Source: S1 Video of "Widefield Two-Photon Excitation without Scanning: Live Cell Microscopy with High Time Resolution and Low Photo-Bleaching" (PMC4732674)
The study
The authors light a whole microscope field at once with a stationary, weakly focused femtosecond-pulsed infrared laser (widefield two-photon excitation, no scanning) and compare it with ordinary widefield single-photon excitation from a mercury lamp (about 485 nm), using stained fibres, fixed cells and live neurones.

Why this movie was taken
It compares the two kinds of illumination during long, fast recordings of live cells. The cells are primary rat hippocampal neurones in culture (11-14 days in vitro), at room temperature, loaded with Fluo-4 AM, a dye that is brighter when intracellular calcium is higher; dye loss by bleaching also changes brightness. No drug is described for this movie. Greyscale; left panel single-photon (about 2.5 mW), right panel two-photon (about 360 mW); the panels show different fields of cells. Irradiation was continuous and the camera ran at 100 Hz, but the movie shows one frame every 5 s, from 0 to 590 s (clock printed in each panel). Scale bar 15 µm.

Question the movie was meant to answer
How does the fluorescence of the cells behave over about 10 min of continuous irradiation under each kind of excitation?

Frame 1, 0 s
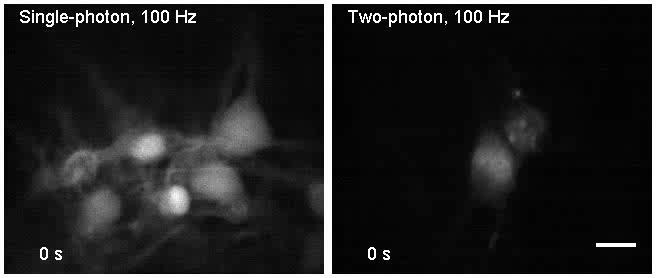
These are living hippocampal neurones, about two weeks into culture and old enough, from other work, to have formed synapses and to fire spontaneously. Their esterases cleave Fluo-4 AM and trap the dye inside. At rest, pumps and exchangers hold cytosolic calcium near 100 nM; spikes and glutamate receptors admit calcium, and Fluo-4 brightens until it is cleared. Continuous light adds a second process: excited dye is gradually destroyed, and the reactive oxygen formed can injure membranes and calcium handling. The experiment asks which process governs each cell's signal over ten minutes.

At the start, the single-photon field holds a cluster of dye-filled somata, including a large, roughly pyramidal one giving off tapering processes among hazy neurites. Two small, compact somata far outshine their neighbours. They may hold more calcium, but heavier dye loading or a rounded, thicker shape would look the same, and one frame cannot separate these. In the two-photon field, one soma is smoothly filled, whereas its neighbour is mottled, probably because dye has entered organelles or the cell is stressed. Its fainter overall signal says little about calcium, since cells and excitation differ. Frames 5 s apart will miss or undersample most brief, spike-driven transients, but should reveal sustained calcium changes and dye loss.

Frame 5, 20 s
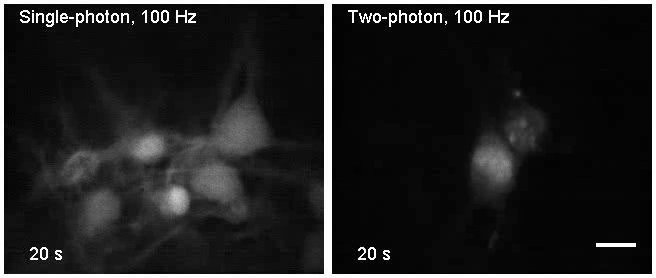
Under single-photon light the neurones are already losing usable Fluo-4. The compact bright somata, the large pyramidal cell and its neighbours all dim steadily over 20 s while keeping their outlines and rank order. Bleaching explains this better than calcium clearance: cells with different activity would be unlikely to lower calcium together, and resting calcium leaves little room to fall. The two brightest somata fade along with the rest, so their brightness shows no sign of being a passing calcium transient, though a sustained elevation remains possible.

The two-photon cells show no comparable loss. The smooth soma brightens modestly by about 10 s and stays brighter, while its mottled neighbour changes little. A change in laser power should have affected both, so a small calcium rise is plausible, from spontaneous activity or possibly from the irradiation itself; slight focus drift could also contribute. No soma visibly swells or blebs, so there is no structural sign of injury yet.

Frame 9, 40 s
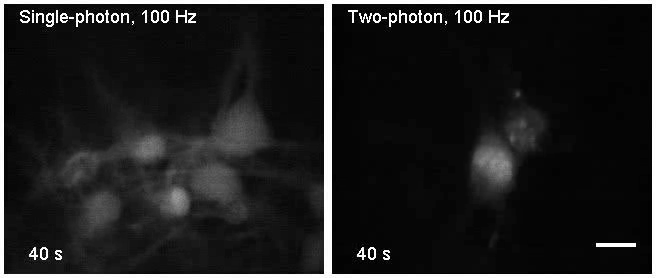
The single-photon neurones go on losing Fluo-4 signal together. From 20 to 40 s the large pyramidal cell, its neighbours and the neurites between them all fade gradually, with no step or rebound, as expected when each excitation cycle carries a small chance of destroying the dye. The two compact somata, the lower of which has been the brightest cell throughout, each lose about a quarter of their signal in this interval, slightly more than the pyramidal cell. Calcium may be declining there on top of bleaching, but uneven light or focus could do the same.

The smooth two-photon soma has not levelled off: it creeps up further, to about a fifth above its starting signal, while its mottled neighbour is almost unchanged. A rise still building after 40 s is too slow for a single spike-driven transient, so if calcium is responsible, entry is persistently outpacing clearance; a small focus shift remains possible. Net dye loss is not yet apparent there, but these dimmer cells may also undergo fewer excitations, so this is not a per-photon comparison. Somata in both fields keep their shape.

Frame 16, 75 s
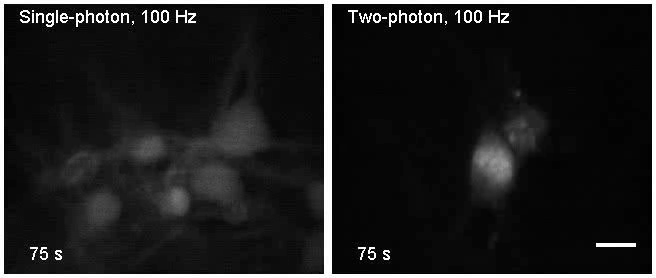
Bleaching still dominates the single-photon neurones, but they no longer fade in strict proportion. From 40 to 75 s the two compact somata lose much of their lead, the large pyramidal cell and its processes dim gradually, and the fine neurites sink toward background. The soma at the lower left of the cluster holds its signal better. Pure first-order bleaching under even light would preserve brightness ratios, so something else probably contributes: calcium may be falling in the compact cells or creeping up in the lower-left one, partly masking its dye loss. Uneven illumination could also do this. No cell flashes or rebounds, though 5 s sampling could miss brief transients.

The smooth two-photon soma keeps gaining signal, reaching more than a quarter above its start. A smooth climb lasting over a minute is unlike the synaptic calcium events of other neurones in this study, which rise and fall within several seconds. Slowly mounting calcium could produce it, but so could continued release of working dye by esterases, or focus drift. Its mottled neighbour stays level, and the bright speck beside that cell loses nearly a tenth of its signal, so the laser has not simply become stronger. Neither field shows blebbing or swelling.

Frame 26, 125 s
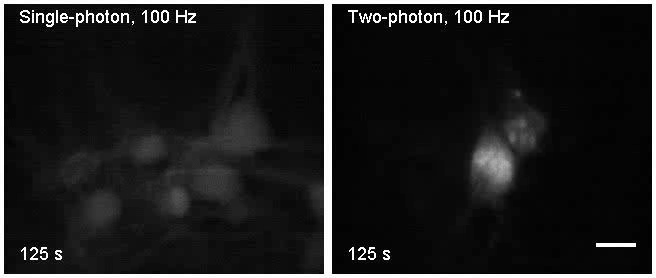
Both two-photon neurones are now gaining Fluo-4 signal. The larger soma climbs by about a sixth over these 50 s, to half again its starting level, and from about 110 s its mottled neighbour, level until then, begins to brighten too, mostly in its internal patches. Calcium may be rising in both cells, with dye-filled organelles contributing in the mottled one. Their different onset times argue against a change in laser power, which would lift both at once. Focus drift could still contribute, because one of the larger soma's basal processes fades while another emerges. Both cells keep their outlines without obvious blebbing. A rising signal can also conceal slow bleaching, so it does not show that no dye is being lost.

The single-photon neurones keep losing working Fluo-4, and their somata are converging on a similar dim level. The upper compact soma fades until it barely exceeds its neighbours, the lower one keeps only a small lead, and most fine neurites approach background. The lower-left soma now dims with the rest, which weakens my earlier suggestion that rising calcium was masking its dye loss. The fade is gradual, without flashes or rebounds, so bleaching remains the simplest main cause. As dye disappears, a calcium rise would also become harder to detect.

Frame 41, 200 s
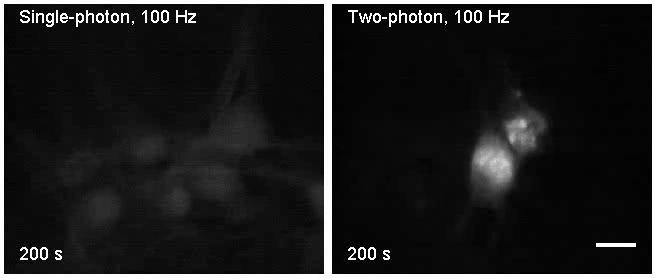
The mottled two-photon neurone is probably losing its grip on resting calcium. The rise that began before 125 s accelerates, steeply after 175 s, so that its signal grows by about 80% over this interval and its inner patches rival the larger soma by 200 s. The touching soma also brightens, but only by about 15%, so stronger laser output cannot explain the mottled cell's climb, and the focus shift I allowed at 125 s is unlikely to be its main cause. A smooth rise over tens of seconds without visible recovery does not resemble a spike-driven transient. More likely, calcium influx or release is outpacing clearance, with dye-filled organelles perhaps taking up some of it. A faint, out-of-focus cell nearby also starts to brighten, so several cells may share a slower stress. Light may be that stress, but spontaneous deterioration, dye redistribution or fluorescent photoproducts, which intense multiphoton light creates in other nervous tissue (PMC4208781), could look similar. The mottled soma shows no clear swelling or blebbing.

The single-photon neurones keep bleaching: the lower compact soma loses its remaining lead, and all the somata sink toward background without rebound. Their fading dye could now hide a comparable calcium rise.

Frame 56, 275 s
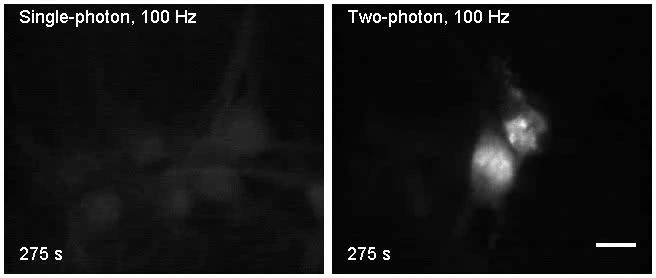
The mottled two-photon neurone has reached a raised plateau, and signal is now appearing in its process. Its steep climb continues to about 220 s and then stops abruptly at some two and a half times its starting signal. Calcium entry and clearance may have reached a new balance, or the dye there may be approaching saturation. As the soma levels off, the thin process leading away from it emerges from background, and by 275 s it is visible as an irregular, beaded strand. A calcium rise extending into the process is plausible. Under excitotoxic stress in other neurones, dendritic beads hold persistently high calcium (PMC12502544), but this strand may have been beaded before it became visible.

The larger soma still creeps upward by several per cent, its basal processes become slightly clearer, and the faint neighbouring cell goes on brightening, so a small focus change or a field-wide rise may contribute. Neither of the two clear somata obviously swells or blebs.

The single-photon neurones keep fading, now more slowly in absolute terms because little working dye remains, and none of their somata rebounds.

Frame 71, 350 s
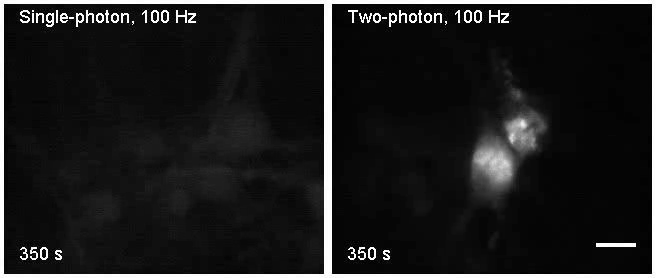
The mottled two-photon neurone neither recovers nor collapses: its patches keep their raised Fluo-4 signal more than two minutes after the steep climb ended. Both somata peak between about 270 and 325 s, then lose the first few per cent. Clearance has not visibly restored the earlier level, yet the mottled cell retains its dye. A ruptured membrane would be expected to let free Fluo-4 leak out and the soma darken, so gross lysis is unlikely, although dye held in organelles would escape more slowly. The beads along its process become a little more distinct while the soma no longer brightens. Late calcium spread into the process or a small focus change could explain this.

A neurite in the single-photon field is becoming beaded. One swelling, already faint at 275 s beside a soma of the cluster, stands out by 300 s, and a second forms farther along the same neurite. Both gain contrast while the cells around them bleach, so local swelling or accumulation of material is likelier than dye loss alone. In other neuronal cells, focused blue light makes neurites retract (PMC6890775), so light injury is possible but unproven. All the single-photon somata are now similarly faint, partly perhaps autofluorescence. They can report little about calcium, and their dimness does not show they have died.

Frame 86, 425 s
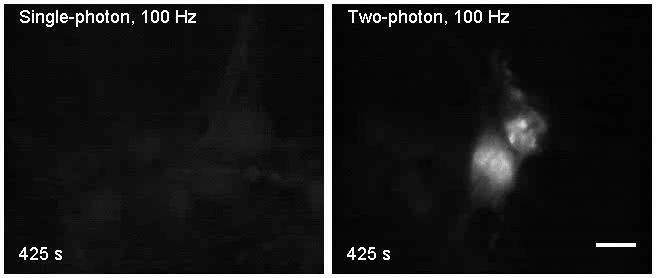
Both two-photon neurones still hold most of their Fluo-4 signal, but losses are now clear in both. Between 350 and 425 s each soma dims by about 7%. Because the touching cells fade together, slow dye loss is more likely than calcium recovery in either one. The beads along the mottled cell's process hold their signal, which argues against a fall in laser power. The larger soma fades mainly in its bright centre, while its dimmer base changes little. More excitation in the brighter part of the beam, or faster loss from a dye-rich nucleus, could do that, but neither can be told from these frames. The mottled cell's patches stay as distinct as before, so its disturbed state has not clearly reversed, and neither soma visibly swells, blebs or empties.

The single-photon neurones lose a little more of what remains, and the pyramidal cell is only marginally clearer than the other somata. That slow tail fits nearly exhausted dye plus autofluorescence. The beaded neurite goes on changing: the swelling nearest the soma slides about 2 µm away from it along the neurite, toward the nearly stationary second one. Movement along the neurite's own course makes refocusing alone an unlikely explanation, and fits transport of material or a remodelling, perhaps injured, neurite.

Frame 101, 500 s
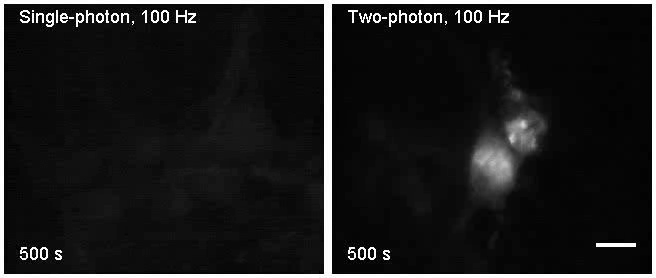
Both two-photon neurones go on losing Fluo-4 slowly. From 425 to 500 s the larger soma and its mottled neighbour each dim by about 5-7%, gradually, with no step or flash. The beads along the mottled cell's process neither dim nor blur, so focus drift or weaker laser light explains this fade less well than slow bleaching in the somata, though slow dye leakage or falling calcium would also fit. The mottled cell's bright patches persist, giving no clear sign that it has regained calcium control, but a partial recovery could be hidden within the shared decline. Both somata keep their outlines without obvious swelling or blebbing, so any light-induced stress has not become visible structural collapse.

The single-photon neurones have almost no usable reporter left. The pyramidal cell, its thick process and the other somata are all barely detectable, so calcium activity there would now go unseen. On the beaded neurite, the swelling nearer the soma moves roughly another 1-2 µm outward and the gap between the two beads narrows. The neurite is therefore still being reshaped or carrying material, which living cytoskeleton or passive retraction could each produce.

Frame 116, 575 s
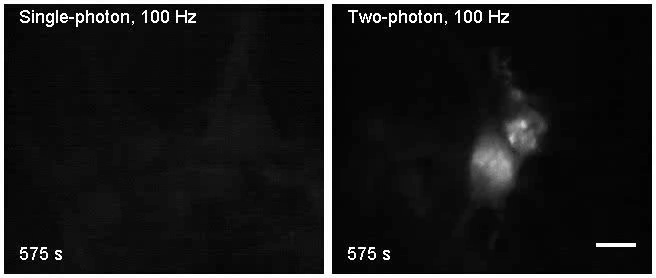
The two-photon neurones continue the same slow decline. Over these 75 s the larger soma and its mottled neighbour lose roughly another 5-7% of their signal, while the beaded process holds steady, as expected if dye in the somata is still bleaching. The mottled cell remains near twice its starting signal about six minutes after its climb ended, with no clear recovery. That fits calcium held at a new balance, or dye lastingly redistributed into organelles. Neither soma flickers, so although they retain fluorescent dye, nothing here shows that they still respond; dye held in organelles or near saturation would also look this smooth. Both keep their outlines, which argues against gross membrane rupture but does not show that they are healthy.

The single-photon neurones are down to ghosts, with the pyramidal cell and its thick process easiest to see, probably residual dye plus autofluorescence, so they can neither reveal activity nor prove death. The two swellings on the beaded neurite have drawn together and can no longer be told apart reliably. Under these settings Fluo-4 lasts far longer with two-photon excitation, but different cells and unknown excitation rates prevent a per-photon comparison.

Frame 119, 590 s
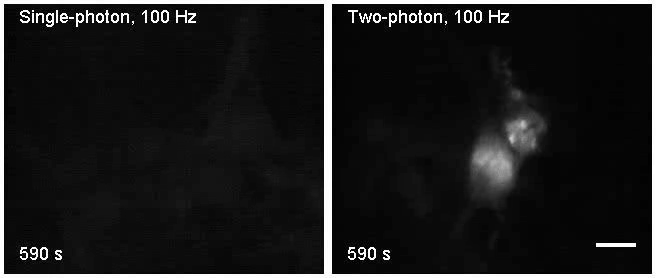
Neither group of neurones visibly changes in these last 15 s. In the two-photon field, the larger soma ends about half again as bright as it began and the mottled one about twice as bright, with its bright patches and beaded process intact. The recording therefore ends without recovery of either cell's earlier level and without the emptying expected from gross membrane rupture. Other neurones in this study, recorded under two-photon light, show spontaneous calcium events lasting several seconds that would appear as large jumps even between frames 5 s apart. These two cells vary by only one or two per cent from frame to frame, so they were not firing such large events, although smaller or briefer ones could be missed.

The single-photon neurones remain a trace, clearest in the pyramidal cell and its process. Over ten minutes their signal was governed mainly by bleaching, whereas the two-photon cells kept enough dye for slow rises, probably partly calcium-driven, to show in both. Whether the light caused those rises cannot be settled without an unirradiated control.

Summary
Neurones trap Fluo-4, which brightens when calcium entry or release outpaces clearance, while light gradually destroys the dye. Under single-photon light, loss of dye dominated. All somata dimmed from the start, losing about half their signal within roughly 40-95 s, the compact, initially brightest ones faster than most. By 275 s the somata were faint, and by 590 s less than a tenth of the starting signal remained, clearest in the pyramidal cell and its process. This fading hid whatever calcium was doing and does not show that the cells died. From 275 s one neurite became beaded, and its beads shifted along it.

The two-photon neurones retained dye and behaved individually. The larger soma brightened slowly for five minutes, to nearly twice its start. Its mottled neighbour stayed level until about 110 s, then climbed, most steeply between 175 and 220 s, to about two and a half times its start, probably because calcium control weakened; its beaded process then became visible. Both somata peaked near 270-325 s and lost about a fifth by 590 s, fitting slow bleaching. Neither returned to its starting level. Both kept their outlines, arguing against gross membrane rupture but not proving health.

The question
Under single-photon excitation the neurones lose nearly all their Fluo-4 signal; under two-photon excitation they keep it and end brighter than they began. The movie answers this clearly for these fields: single-photon cells fade progressively, while two-photon cells brighten for about five minutes, then decline by about a fifth.

It answers only partly why. Rising signal could offset dye loss, so the two-photon traces do not measure bleaching. The fields, powers and probably excitation rates differ, and only two somata are seen clearly under two-photon light. Large synaptic events lasting several seconds, seen in other neurones of this study, would have shown as jumps and did not; smaller or briefer ones could be missed. There is no unirradiated control.

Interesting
1. The mottled neurone grows about 80% brighter while its touching neighbour gains only about 15% (125-200 s). It may be failing to clear calcium, perhaps with loading of organelles, or forming fluorescent photoproducts, as intense multiphoton light does in other nervous tissue (PMC4208781). A cell-specific change is very likely, its calcium origin moderately so. Test with a ratiometric dye, mitochondrial and ER calcium sensors, undyed cells, a viability marker, and cells lit only briefly at intervals.

2. The larger soma brightens smoothly from the first 10 s to about 320 s, and a faint neighbouring cell brightens too. Light may trigger sustained calcium entry or release; continued dye activation by esterases or focus drift are alternatives. My confidence in a calcium cause is low. Test with repeated light onsets at several powers, calcium-free medium, tetrodotoxin, and a calcium-insensitive dye.

3. In the single-photon field, beads appear on a neurite at 275-300 s, one slides about 4 µm away from the nearby soma by 500 s, and they converge by about 550 s. The beads are probably real, since they gain contrast as everything else fades; light-induced injury is one cause, with low confidence, and transport or drifting material are others. Test with a photostable membrane label, focal stacks, and unirradiated neighbours.

